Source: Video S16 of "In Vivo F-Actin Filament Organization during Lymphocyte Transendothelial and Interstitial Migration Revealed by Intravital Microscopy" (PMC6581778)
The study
The authors use confocal intravital microscopy of the mouse inguinal lymph node to film lymphocytes and their F-actin around high endothelial venules (HEVs), the vessels through which lymphocytes enter the node, and test inhibitors of actin regulators and myosin II.

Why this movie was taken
It is the CK-666 test (an inhibitor of the Arp2/3 complex, which nucleates branched actin). Two sets of LifeAct-GFP lymphocytes were injected intravenously into one mouse: untreated cells (green only) and CK-666-treated cells also stained with CellTracker Orange (magenta; they carry GFP too, so can look pink or white). LifeAct-GFP reports F-actin. Indigo is Alexa Fluor 647 anti-PECAM-1, outlining vessel endothelium. Single panel, about 25X, one frame per 30 s, about 60 min; printed clock 0:00:00 to 1:00:39. Scale bar 60 µm. The drug progressively washes out after transfer.

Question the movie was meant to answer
How do CK-666-treated and untreated lymphocytes compare in their interaction with the vessel wall and passage out of the vessels?

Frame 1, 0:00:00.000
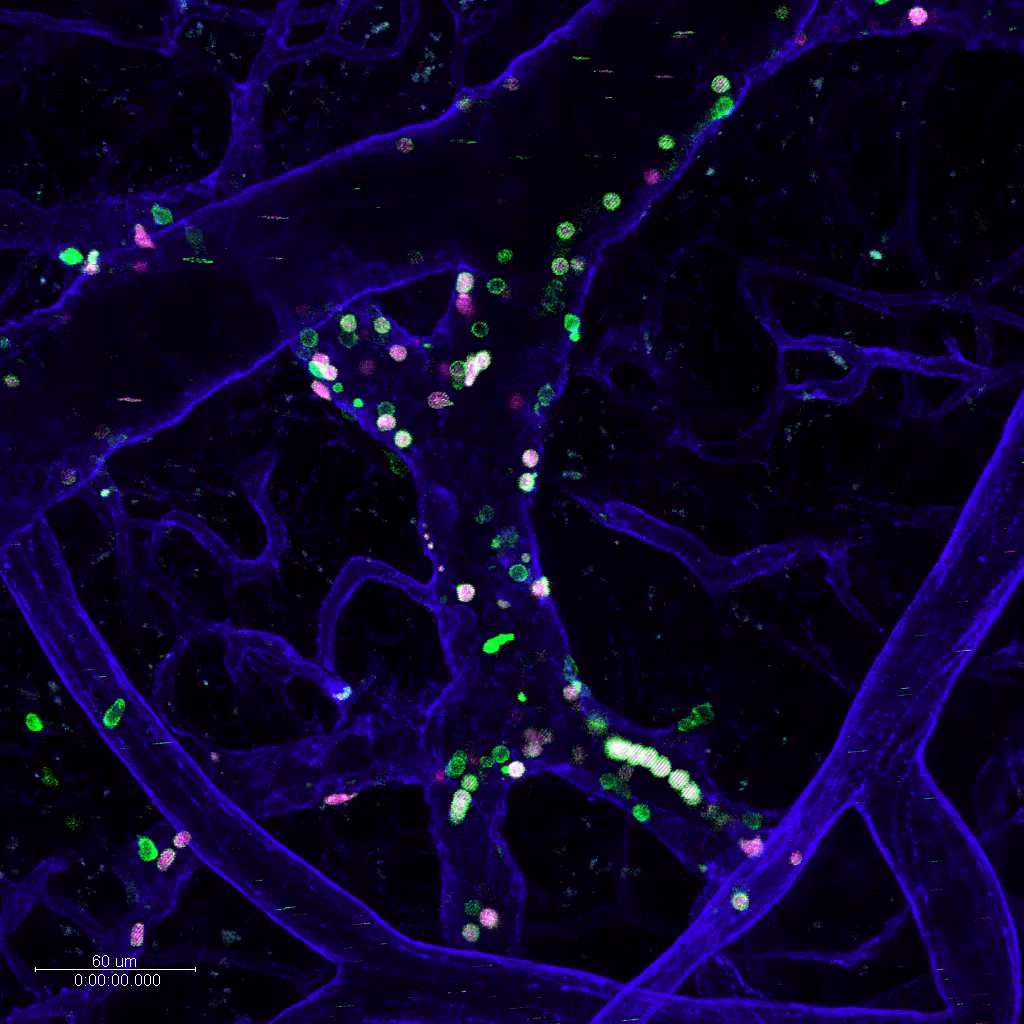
Lymphocytes are leaving the blood through a branched high endothelial venule, whose PECAM-1-outlined branches join a trunk that opens into a much wider vessel, probably the collecting venule. In lymph nodes generally, lymphocytes tether and roll on HEV endothelium through L-selectin, chemokines activate the integrin LFA-1 so they arrest, and they then crawl, cross the wall and migrate through the tissue. Arp2/3 builds the branched actin behind broad, sheet-like protrusions. Comparing CK-666-treated with untreated cells in the same vessel asks which of these steps need it, although washout should gradually weaken the block.

Both populations have already reached the vessel and sit along the walls of the trunk and its branches, so treated cells can at least get to the endothelium. Most are round, many untreated ones with LifeAct-GFP in a cortical ring, as expected before polarization. A few cells of both kinds are elongated, and several untreated cells lie outside the HEV, either in tissue after crossing before filming or in small vessels. The bead-like row in a lower branch is probably one rolling cell caught at successive focal planes, and short luminal streaks suggest cells carried in fast flow. One frame cannot separate rolling from firm arrest, or show whether the treated cells cross less.

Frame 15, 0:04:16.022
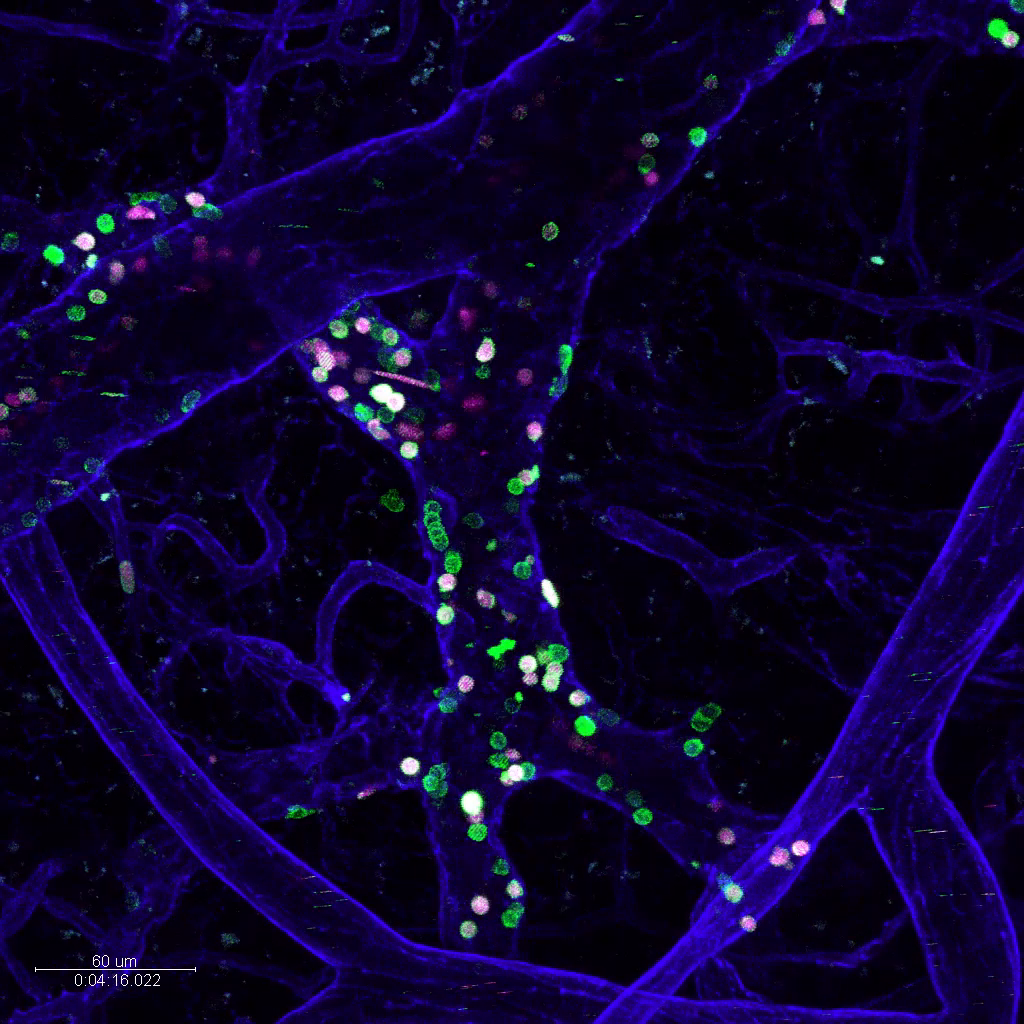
The HEV is gathering lymphocytes faster than they leave, and both populations are being captured: crowding has increased along the trunk and especially in the wedge where it opens into the wide vessel. Short bead rows appear at a new wall position and vanish between frames, as expected of rolling cells. Other cells, including CK-666-treated ones on both trunk walls, stay near the same spot for minutes, so they have probably arrested firmly. Tethering and arrest therefore seem not to need full Arp2/3 activity, in keeping with their reliance on selectins and integrins.

One treated cell on the trunk wall changes from round to elongated without moving away, so treated cells can still deform, though whether it is crossing is unclear. An untreated cell outside the opposite wall changes shape and shifts roughly 14 µm along it, consistent with slow interstitial crawling. Most untreated cells that lay far from the HEV were gone within 40 s, too fast for crawling, so they were probably in small vessels. Two dim untreated cells just outside the side branch stay, and a round untreated cell settles at the branch wall beside them.

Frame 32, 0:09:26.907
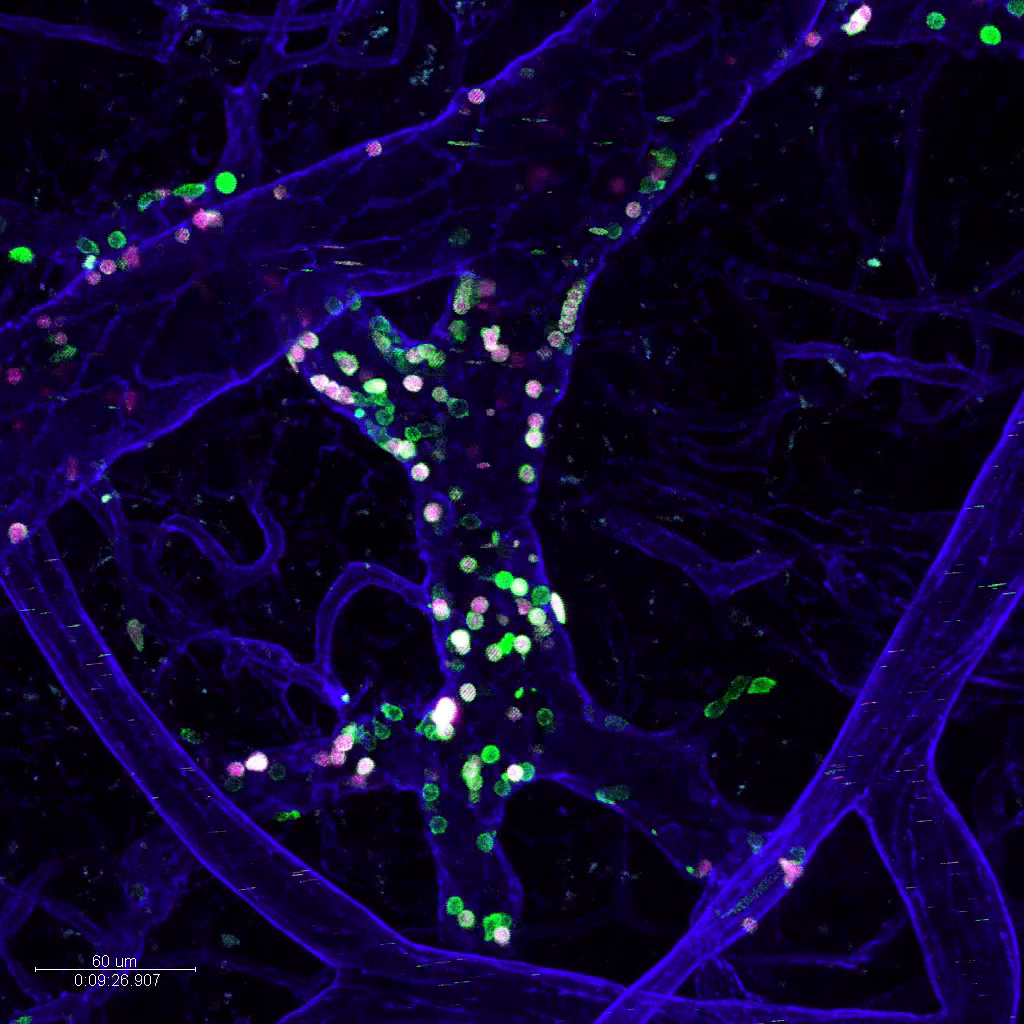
Capture and release now look to be in rapid exchange along the HEV. The lower branch on one side of the trunk gathers a mixed cluster, while the opposite branch loses most of its cells, too quickly for that many to have crossed its wall, so most probably let go or rolled on. CK-666-treated cells also appear as transient bead rows in the trunk, strengthening the case that they roll as well as arrest. Some cells of both kinds hold position for the full five minutes.

An untreated cell gives the first traceable exit. It had rested, round, at the wall near the end of the branch that emptied. At about 5:47 it lengthens, slips past the PECAM-1 outline and overtakes a dim untreated neighbour, covering about 33 µm by 9:27. At roughly 9 µm/min, this fits crossing followed by interstitial crawling with front-to-rear polarity, although a small vessel there cannot be excluded. The neighbour outside hardly moves. The elongated treated cell on the trunk wall shifts less than 10 µm and has not visibly crossed. No treated cell can be followed out, but five minutes is too short to tell.

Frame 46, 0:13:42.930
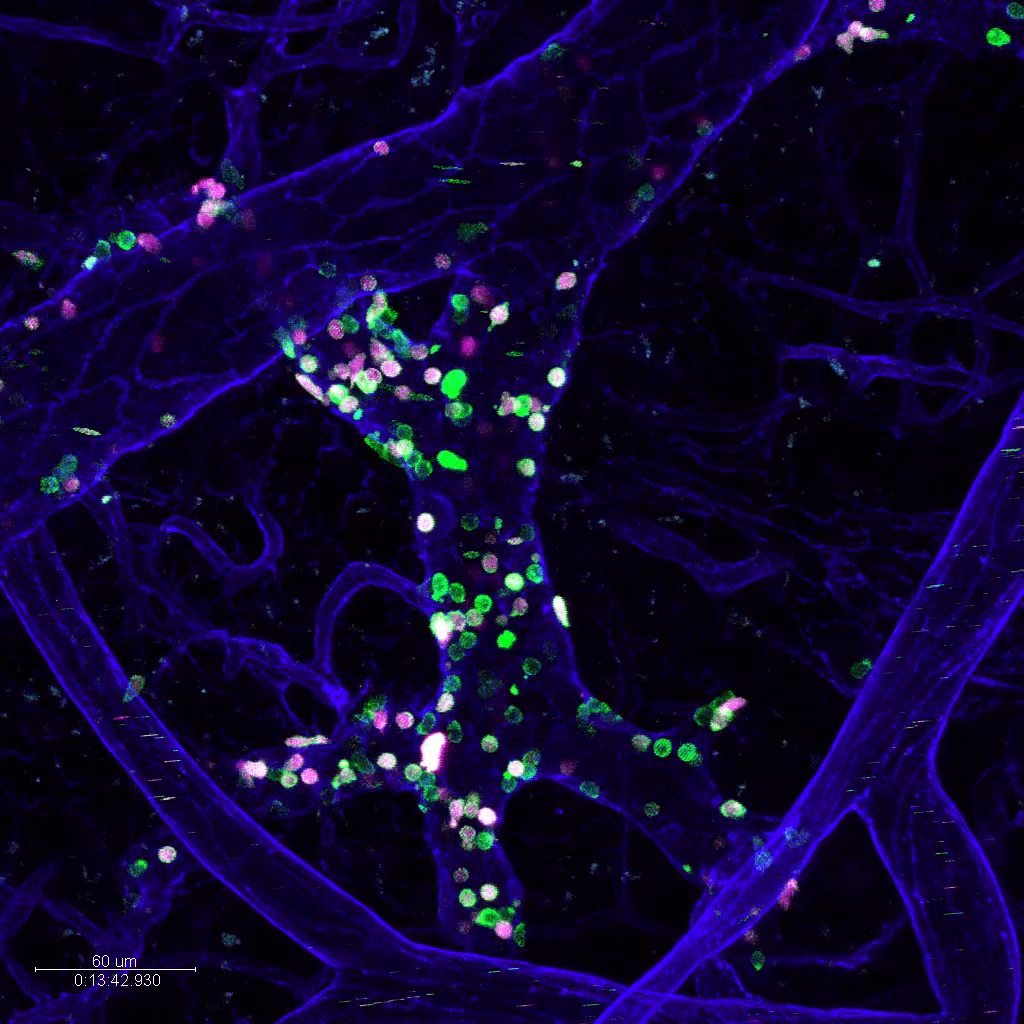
The HEV keeps exchanging cells while some CK-666-treated lymphocytes progress beyond arrest. A large, bright treated cell (or pair) at the trunk's branch point holds still for over two minutes, then lengthens and moves about 13 µm along the wall in the last two, as expected if it polarized and began crawling. Fast bead rows of both populations still come and go in the trunk, while the wedge fills further with mixed cells and the side branch that had emptied regains some.

In that branch, a treated cell elongates where the untreated cell had left and moves roughly 25 µm in three minutes, ending outside the PECAM-1 outline. A second treated cell, with brighter GFP, follows it within about a minute. By the standard applied to the untreated cell, both are good exit candidates, only minutes later, but the projection cannot exclude a side vessel. The untreated cell has meanwhile travelled another 35 µm or so, about 8 µm/min. The elongated treated cell on the trunk wall has barely moved, so treated cells vary, perhaps through uneven inhibition or washout.

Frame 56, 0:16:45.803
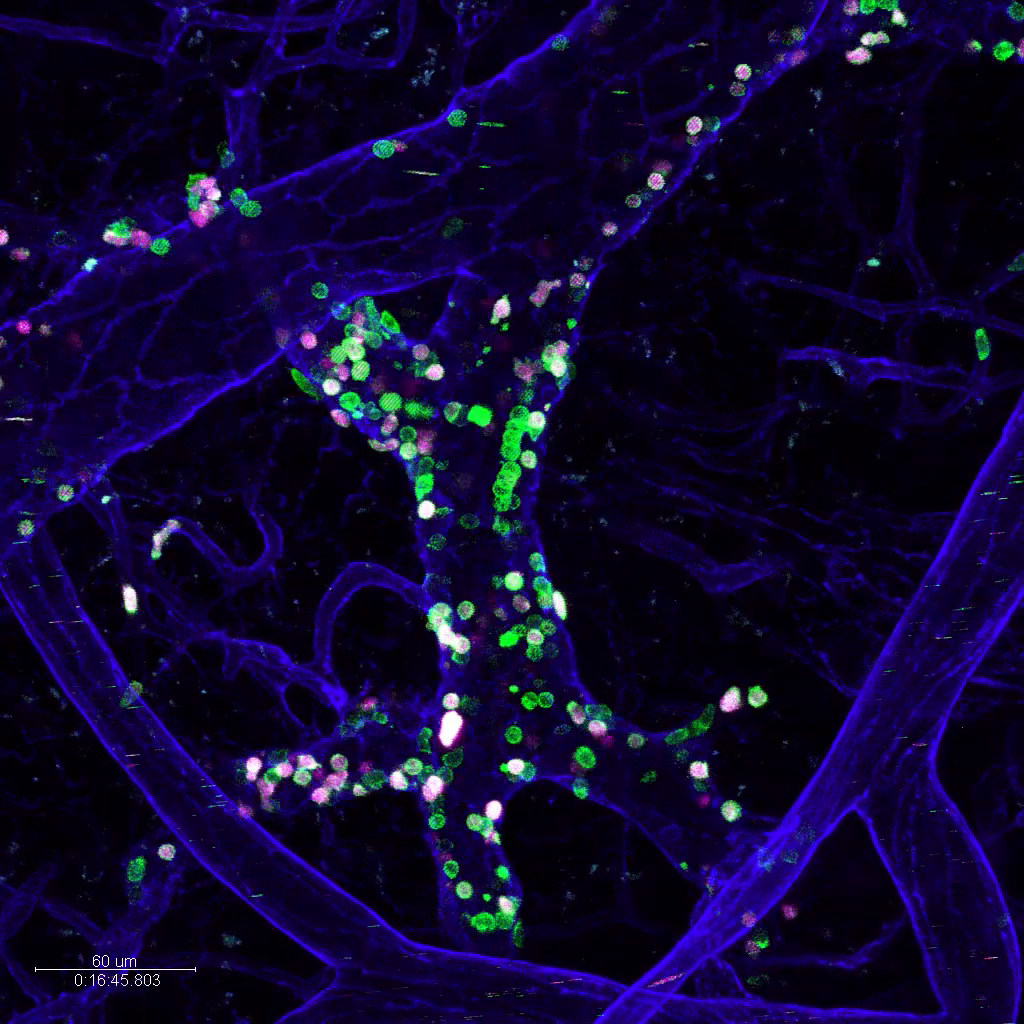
Within the trunk, untreated lymphocytes now separate into crawlers and rollers. One bright LifeAct-GFP cell edges about 20 µm toward the wide vessel, roughly 7 µm/min, as expected of integrin-dependent crawling. A second, apparently one cell, covers about 15 µm in 37 s and becomes teardrop-shaped, its thin tail trailing, perhaps a uropod or a membrane tether. A 45 µm bead row then appears beside the opposite wall, probably rolling again. Cells of both kinds also line the wide vessel's wall beyond the trunk mouth, probably released or rolling cells.

The bright treated cell (or pair) at the branch point shifts another 10–13 µm along the wall, so some treated cells reposition after arrest, whether by incomplete block, washout or Arp2/3-independent motility. The elongated treated cell on the trunk wall remains put. Outside the side branch, the first treated exit candidate rounds up with almost no net movement, while the second treated cell, dominated by its bright GFP but still carrying CellTracker, moves out ahead of it. Two treated cells now rest outside the branch outline, which strengthens the case for exit without excluding a side vessel. Elongated cells appearing suddenly elsewhere are probably in capillaries.

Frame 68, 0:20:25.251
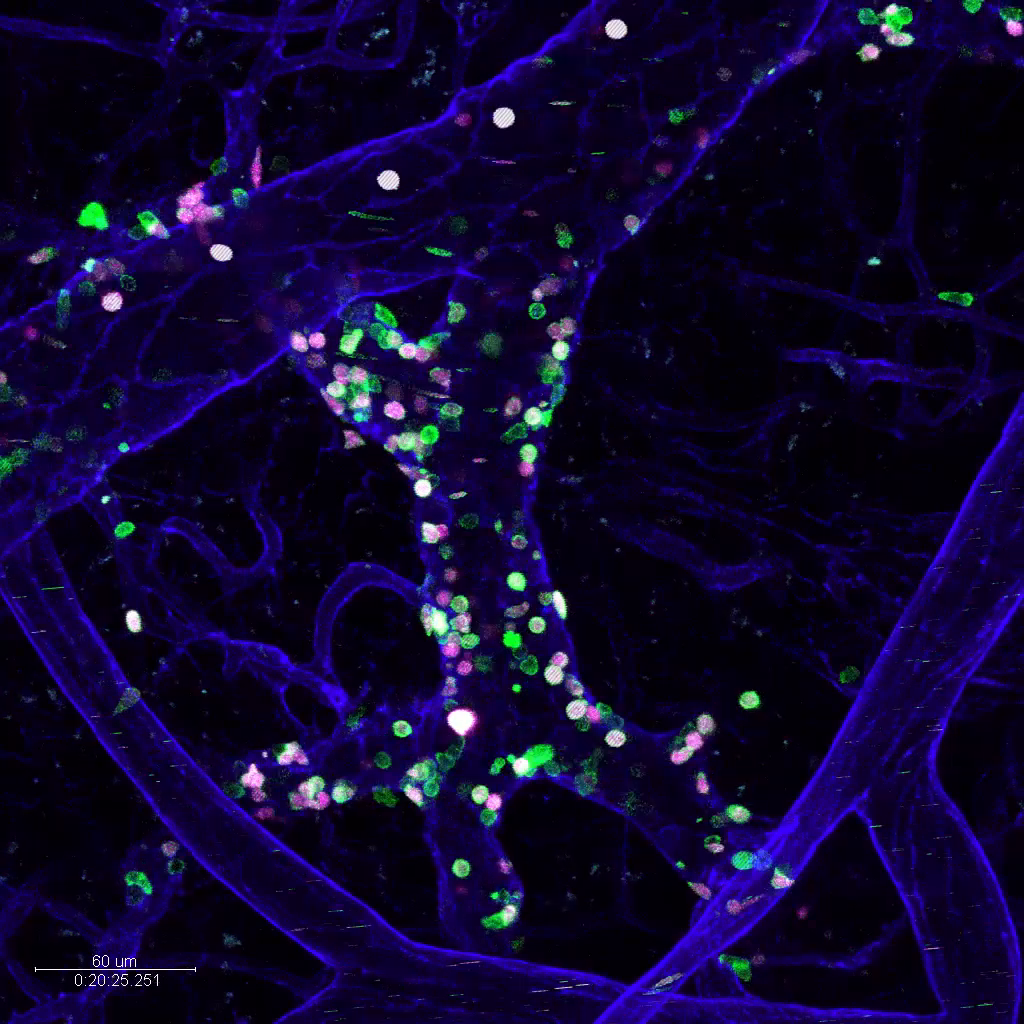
Release into the wide vessel, as well as capture, is shaping the lymphocyte population. A CK-666-treated cell is probably being carried along that vessel: at least four matching bright profiles, 50–70 µm apart and absent from neighbouring frames, suggest one cell caught at successive focal planes. Similar treated profiles along the trunk wall lie only about 15–18 µm apart, probably a slower, rolling cell held back by selectin bonds.

Among untreated cells, one pulls away from the mixed cluster at the wide vessel's far wall, its thin tail still reaching back at about 17:20. It is free some 8 µm farther out half a minute later, then lost, probably an exit at that site. The bright trunk crawler advances about 10 µm, pauses for nearly two minutes, then vanishes within 37 s, probably detaching rather than crossing.

Treated behaviour remains mixed. One cell creeps steadily along the trunk wall at about 2 µm/min, but the branch-point cell (or pair) rounds up and barely moves, and the elongated wall cell stays put. Outside the side branch, the first exit candidate shifts about 13 µm back toward the trunk, while the bright treated cell stays out. Leaving is therefore reversible, or that cell never fully crossed.

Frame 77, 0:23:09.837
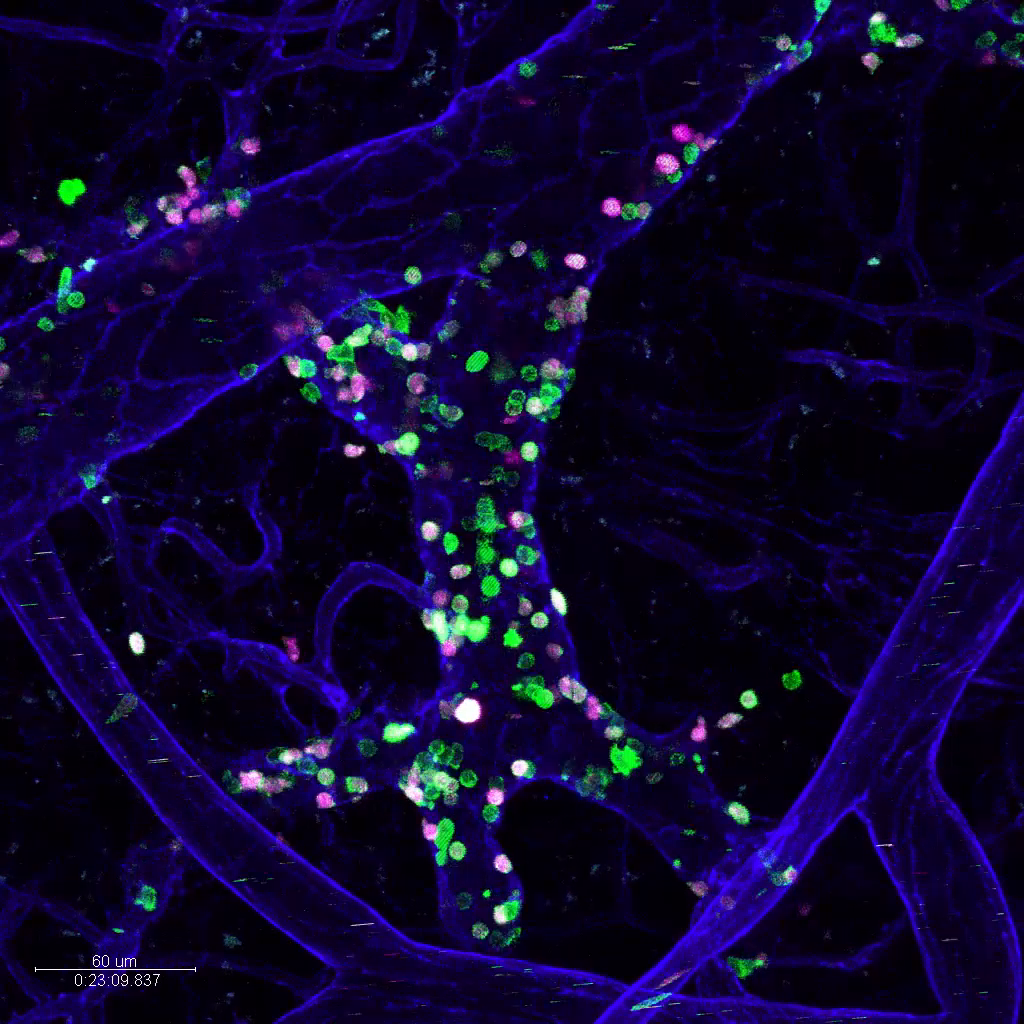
Untreated lymphocytes now show a route back out of the HEV, rolling along its wall into the wide vessel. A bright LifeAct-GFP cell moves up the trunk, about 15 µm in 37 s, then an overlapping row roughly 70 µm long follows the wall round the trunk mouth and is largely gone in the next stack. This is probably one or a few rolling cells. CK-666-treated cells then appear along the same wall, so they probably leave that way too.

Other untreated cells stay and change shape. One elongates and travels roughly 20 µm from the branch point into the trunk, about 8 µm/min, probably crawling. Another arrives in the side branch within 37 s, holds for over a minute and becomes lobed, consistent with arrest and spreading.

Treated cells inside remain less mobile: the branch-point cell (or pair) shifts about 5 µm and the elongated wall cell stays put. Outside the side branch, however, the bright treated cell keeps its place, and another elongated treated cell now lies between it and the branch. More than one treated cell has therefore reached the far side of the outline there, although a small side vessel remains possible.

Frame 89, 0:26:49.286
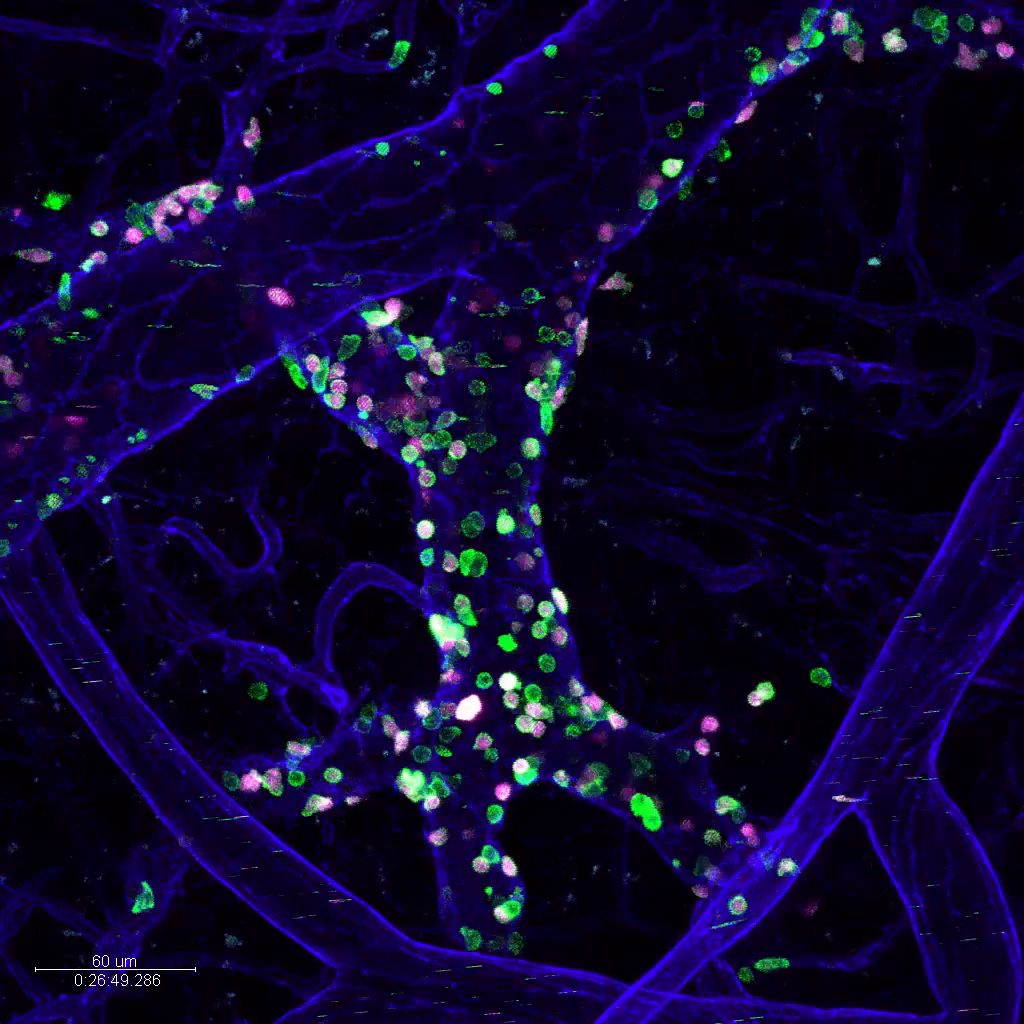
CK-666-treated lymphocytes can now be followed coming through the HEV wall. Near the trunk mouth, a treated cell lies along the PECAM-1 line, bulges past it and is clear of it within about a minute, some 10 µm out and still elongated. A second flattens along the same stretch of wall. Lower down, another treated cell emerges beside the opposite trunk wall with a short tail toward the vessel, moves about 8 µm and then disappears, probably out of depth. Full Arp2/3 activity thus seems unnecessary for crossing, if these cells are still inhibited.

Untreated cells crawl inside the vessel. The lobed LifeAct-GFP cell in the side branch holds nearly still for over two minutes, then lengthens and moves about 12 µm in the last 75 s or so. Another crawls about 20 µm from the opposite branch to the mixed cluster at the junction, roughly 5 µm/min. A spiky one stays put in the trunk, as do the treated branch-point and elongated wall cells, so immobility is not unique to treated cells.

Outside the side branch, an untreated cell advances about 10 µm, and an elongated treated cell now touches the bright treated one. Brief untreated bead rows still follow the trunk mouth, so rolling release continues.

